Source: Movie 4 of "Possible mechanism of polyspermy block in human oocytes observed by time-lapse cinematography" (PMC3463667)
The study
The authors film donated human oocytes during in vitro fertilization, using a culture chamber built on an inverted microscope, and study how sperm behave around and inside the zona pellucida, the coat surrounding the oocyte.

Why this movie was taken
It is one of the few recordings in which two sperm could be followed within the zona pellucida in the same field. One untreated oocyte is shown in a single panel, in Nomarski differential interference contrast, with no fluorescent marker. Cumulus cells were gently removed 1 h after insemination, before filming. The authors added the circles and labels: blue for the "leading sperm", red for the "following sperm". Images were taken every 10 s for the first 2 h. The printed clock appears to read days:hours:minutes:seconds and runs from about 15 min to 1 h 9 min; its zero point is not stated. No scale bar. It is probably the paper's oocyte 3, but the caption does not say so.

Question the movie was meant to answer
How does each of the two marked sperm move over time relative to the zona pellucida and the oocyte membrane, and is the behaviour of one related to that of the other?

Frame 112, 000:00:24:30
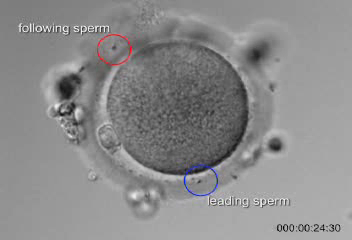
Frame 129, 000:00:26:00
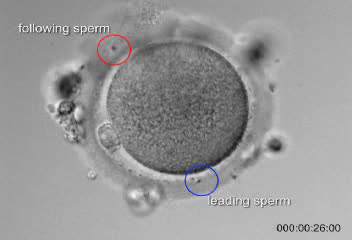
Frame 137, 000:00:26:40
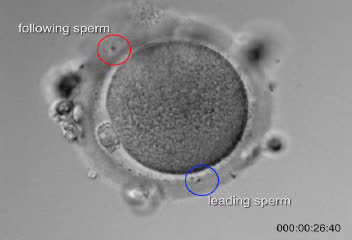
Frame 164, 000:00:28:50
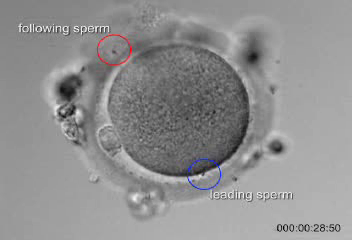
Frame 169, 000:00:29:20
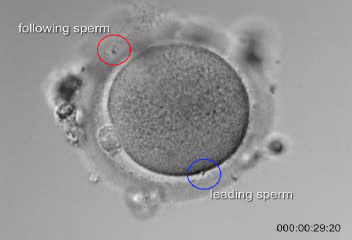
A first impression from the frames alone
The follower may slow while the leader is still leaving the zona, before membrane contact. Seen: from about 26:40 to 28:10 the leader creeps through the innermost zona, and over roughly the same minutes the follower's own gain falls to about half its earlier rate. In the contact sheets the authors' marker on the follower hardly moves in the field after about 27:00. Inference: if the slowing is real, the trigger could be the leader breaching the inner zona or entering the perivitelline space, not oolemma contact or fusion. Otherwise the two events are independent. This order of events is the most discriminating feature of the movie, but it sits near the measuring error.

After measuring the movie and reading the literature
Follower's early slowing is within measuring error
In this one egg the second sperm stops close to the time the first reaches the egg membrane, and the movie cannot show whether it slowed beforehand; in the only other egg that could be measured, it kept its pace while the first sperm left the coat and stopped about a minute after contact.

What could not be tested comes first: depth movement, oocyte 2 (Movie 3 is too unsteady), and the power of the inward projection. The test that would separate 'slow, then stop' from one stop was run and could not decide. Cause is untested throughout.

The question is whether the second sperm slows while the first is still leaving the zona, before it touches the egg membrane. The leader part is correct: it creeps until 28:10 and is at the oolemma by 28:20-28:30. In the raw field the follower moves about 3 px just then, because the whole oocyte slides 1.9-3.1 px, so field position is unreliable.

After subtracting zona-fixed references, speed along the path falls from 0.54 to 0.29 px/min at 26:40-28:20, then to about zero. The reader's 'about half' thus appears as a point estimate. Along the path, between a fifth and a third of earlier 100-s windows were as slow, and a single-break fit puts the stop at 28:05-28:25, with limits of about 27:30 to 29:00. A full stop at 26:40 is rejected.

Some measurements go the other way. The inward projection with five references breaks at 27:30, with none of 53 earlier windows as slow, and a two-break fit lowers the error, though with breaks at 23:00 and 27:50. Contrast also falls as the sperm stops.

Oocyte 1 is sharper. Its follower moves at 0.84-1.21 px/min in x as the leader exits the zona, against 0.55-0.74 earlier; inward speed dips slightly before that with two of four references. It is 0.65-1.1 px short of its final place at the published contact time of 30:50, and 0.4-0.8 px short at 31:00, against late scatter of about 0.15 px. It stops at about 31:45 in fits around the stop (31:25-32:05 with the pooled references; 31:25-32:35 across references); wider fits reach 33:35, and the inward fits are looser still. Movie 1, the same oocyte separately encoded, gives 31:45-32:00.

So pre-contact slowing is seen in 0 of 1 other measurable oocyte and is unresolved here. I judge one stop near contact most likely; zona exit as the trigger is not supported.

For the paper, 'within 10 s' is finer than this movie resolves and does not match my track of oocyte 1 (1 of 2 measured). The final follower rise in Fig 3, oocyte 3, coincides with drift; that drift caused it is inference. The paper reports arrest after contact, not slowing before. In mouse, the zona penetration block has a 48-min time constant.

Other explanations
1. Follower slows when the leader breaches the inner zona (the reader's inference). For: halved point estimate; inward-projection break at 27:30 with five references. Against: not seen in the 1 other measurable oocyte; not required by the path data, which cannot separate it from a single stop. About 10%.
2. Follower stops for its own reasons (turning out of plane, local zona resistance), independent of the leader. For: contrast loss from 40 to 30; oblique path. Against: stop and contact fall within about 1 min of each other in 2 of 2 measurable oocytes. About 15%.
3. Full stop at 26:40-27:00. Rejected for path motion. About 2%.

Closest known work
PMC3463667 (opened; source) is the nearest: same sperm and same arrest; it places the stop after contact and gives no error analysis.
PMC12894720 (opened in passages): mouse, over one hundred sperm tracked; the penetration block has a time constant of 48.3 min and the fusion block 6.2 min. It too concerns later sperm after a first one, but reports a slow post-fusion zona block; the passages read do not follow a second sperm inside the zona.
PMC1712232 (abstract only, not opened): zona of fertilised human oocytes binds sperm but cannot be penetrated.
LEFT AS NEW: nothing established for the pre-contact slowing. No paper in five searches reports it.

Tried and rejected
Raw field position (dominated by drift). Single references in the upper left and lower left (noisy; they shift at the 36:50 focus change). Leader tracking after 28:10 (lost at the dark oolemma; timed by eye). Movie 3: oolemma-referenced distance too noisy, focus drops near 16:30 just before contact at 17:00. A first Movie 1 track used wrong kept-frame times and was discarded; repeated with the right numbers at 30-s spacing in a check. Not run: a power simulation for the inward projection.

